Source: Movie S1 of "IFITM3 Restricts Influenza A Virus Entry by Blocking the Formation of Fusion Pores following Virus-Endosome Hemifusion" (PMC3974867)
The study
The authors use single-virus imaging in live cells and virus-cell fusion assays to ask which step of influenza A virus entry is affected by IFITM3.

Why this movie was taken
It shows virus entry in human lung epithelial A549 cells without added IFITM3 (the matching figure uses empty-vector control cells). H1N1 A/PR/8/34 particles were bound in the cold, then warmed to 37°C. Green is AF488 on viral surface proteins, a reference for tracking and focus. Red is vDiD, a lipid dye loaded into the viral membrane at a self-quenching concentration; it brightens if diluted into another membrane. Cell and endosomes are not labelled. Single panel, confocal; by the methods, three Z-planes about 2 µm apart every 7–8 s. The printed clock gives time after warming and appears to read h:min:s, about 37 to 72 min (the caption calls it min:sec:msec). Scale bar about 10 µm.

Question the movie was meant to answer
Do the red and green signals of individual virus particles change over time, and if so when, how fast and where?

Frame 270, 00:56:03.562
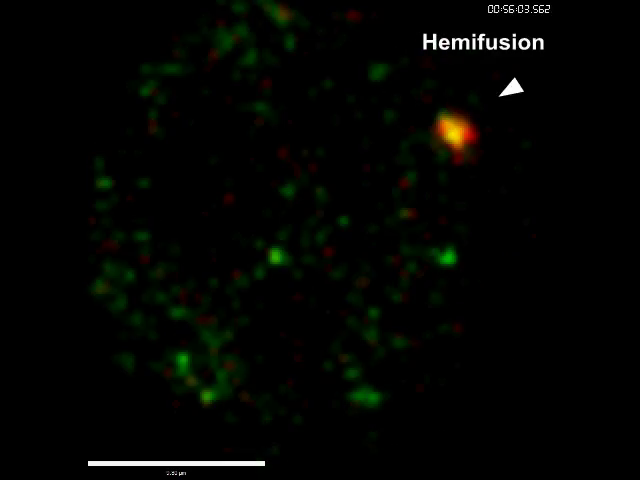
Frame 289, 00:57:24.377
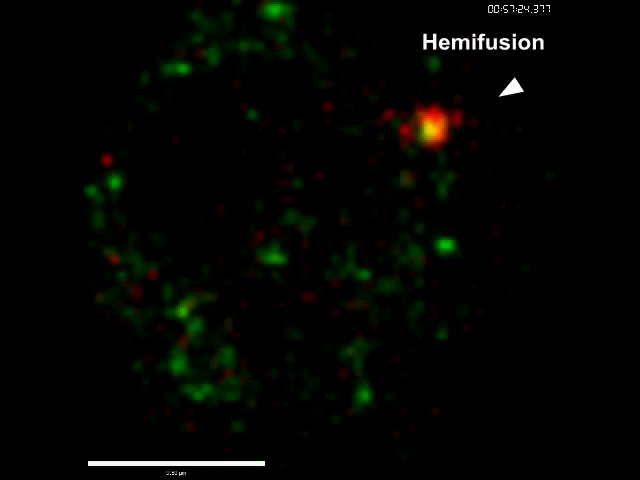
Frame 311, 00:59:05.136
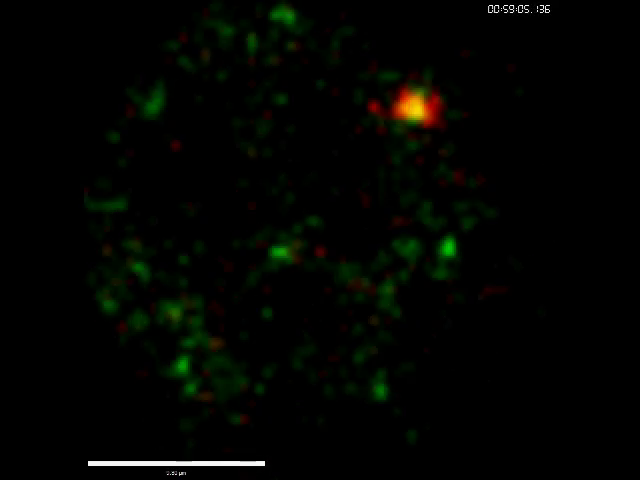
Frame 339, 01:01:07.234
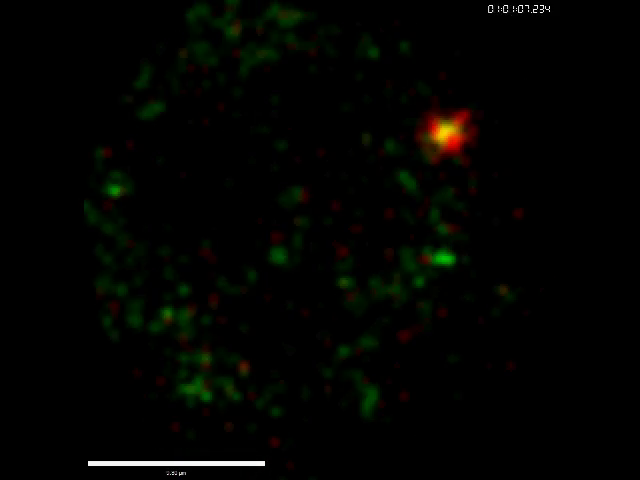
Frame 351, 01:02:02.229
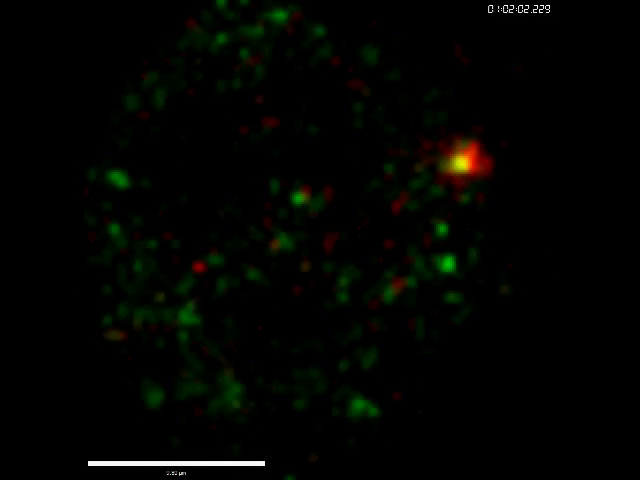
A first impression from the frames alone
Labelled viral surface proteins stay in a compact core for over 16 min after lipid mixing. Frames: AF488 remains a spot about 1.1-1.2 µm wide within a broader vDiD halo to the end, with dips that at least once recover. Knowledge: after full fusion, envelope proteins could diffuse into the endosomal membrane unless they are held by matrix or by their own clustering. Inference: this could be stalled hemifusion, retention by matrix, or unfused particles sharing the endosome. The first is interesting because it would happen without added IFITM3. The width is well above the optical limit, so the core is probably not one spherical virion.

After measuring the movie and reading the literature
Virus surface label stays compact after lipid mixing
In the one event filmed without added IFITM3, the influenza surface-protein label stayed in a compact spot for about 13 minutes after its membrane dye had spread, but without a content marker this cannot show whether fusion had stalled.

What decides the question is missing: no content or matrix marker in the same particle, and no surface-label movie of proven full fusion. S4 and S5 mark contents and core only. The cause therefore stays untested.

What is seen, in 1 of 1 event in Movie S1, is clear. When an influenza particle mixes lipids with an endosome, its dye signal grows more than sixfold and its width rises from 0.84 to about 1.9 µm, mostly at 55-59 min. Clipping does not make this halo. The surface-protein spot keeps its width (after/before 1.00, 0.93-1.07), peak (1.02, 0.97-1.07) and sum (0.99, 0.90-1.14), and its outer ring does not brighten (0.82, 0.74-0.98). Simulated transfer of 30% of the green into the dye's shape would lower the peak to 0.82 and raise the ring to 1.21, so spread of that size should have been seen.

Several measurements limit the claim. After 70 min the green sum is 0.71 of its starting level and the spot is narrower, while green elsewhere is flat. The core is not unusually broad: bright unmixed spots measure 0.94 µm against 1.15 µm for the target before mixing and 1.10 µm after. In both other lipid-mixing movies (2 of 2, both with IFITM3) the core stays narrower than the dye, but it is not steady: green halves in S2, and in S3 it rises 1.62-fold and widens 1.18-fold. Tracking before mixing is weaker there.

The best explanation is the ordinary one: lipid escapes through hemifusion or a narrow early connection while most proteins stay on the particle (about 60%, inferred). Proteins held together after full fusion (about 17%) and unmixed neighbours in the same endosome (about 15%) are not excluded. Because the core-in-halo image occurs with IFITM3 too, it is not evidence for a special stall in the cell without it.

The source paper largely has this already. It relies on a relatively steady AF488 signal, plots it for this event to about 63 min and draws the proteins on a virus within a glowing endosome, shows core and halo in a CHO cell, and warns that dequenching does not discriminate hemifusion from full fusion. Figs S4 and S11 treat only the dye. The nearest other paper opened, PMC6347298, reports a relatively constant surface label in A549 Vector cells. What remains is a bound on protein spread in one event and a late, unexplained dimming. Interest is low.

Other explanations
(1) Full fusion with glycoproteins kept together by matrix or their own clustering: looks identical at this resolution; nothing here speaks directly against it; about 17%. (2) Several particles in one endosome, only some mixed: FOR, target bright and slightly wider (1.10-1.15 vs 0.94 µm); AGAINST weakly, a single green maximum in about 96% of images, which cannot exclude unresolved neighbours; about 15%. (3) Label on aggregated or non-envelope protein: AGAINST, AF488 and anti-HA co-localise; about 5%. (4) Display artefact: clipping and hidden green spread tested and not supported; about 3%. Late green loss (S1 after 70 min; S2): focus, bleaching of this spot, quenching, degradation or dilution too thin to see are not separated; general bleaching is unlikely for S1 because other green is flat after 66 min (7.5e5 to 7.7e5).

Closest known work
Nearest: PMC3974867 (source, opened): same event, AF488 steadiness stated and plotted; Fig. S8 shows core in halo. PMC6347298 (opened, passages): same virus strain, AF647 on surface proteins and SP-DiI18 in the membrane; in A549 Vector cells dye dequenches while surface label is relatively constant; no core width in the passages read. PMC13098200 (opened, passages): electron microscopy of AF568-labelled PR8 in IFITM3 cells shows tight contacts and a hemifusion intermediate; no live dye and IFITM3 cells. PMC3407899 (opened, passages): review of lipid versus content readouts. PMC3764215 (abstract only): flavivirus nucleocapsid trapped after membrane fusion; other virus and marker. Left as new: only a width/ring bound on green spread in one event and the unplotted minutes, including the late fall.

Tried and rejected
Red clipping as source of halo: not supported. Hidden green spread: not supported above about 20-30%. Repeated frames: removed. 'Core far wider than a virion image': not supported against other spots. Resolvable splitting: more than one maximum in about 4% of images before and after. General bleaching: other green falls about 17-19% over the whole movie. Same spread test in S2/S3: S2's ring metric is insensitive (simulated spread lowers it) because of crowding; green sums are not steady in either. S4/S5 as full-fusion control: impossible. Simple bootstrap replaced by block bootstrap.

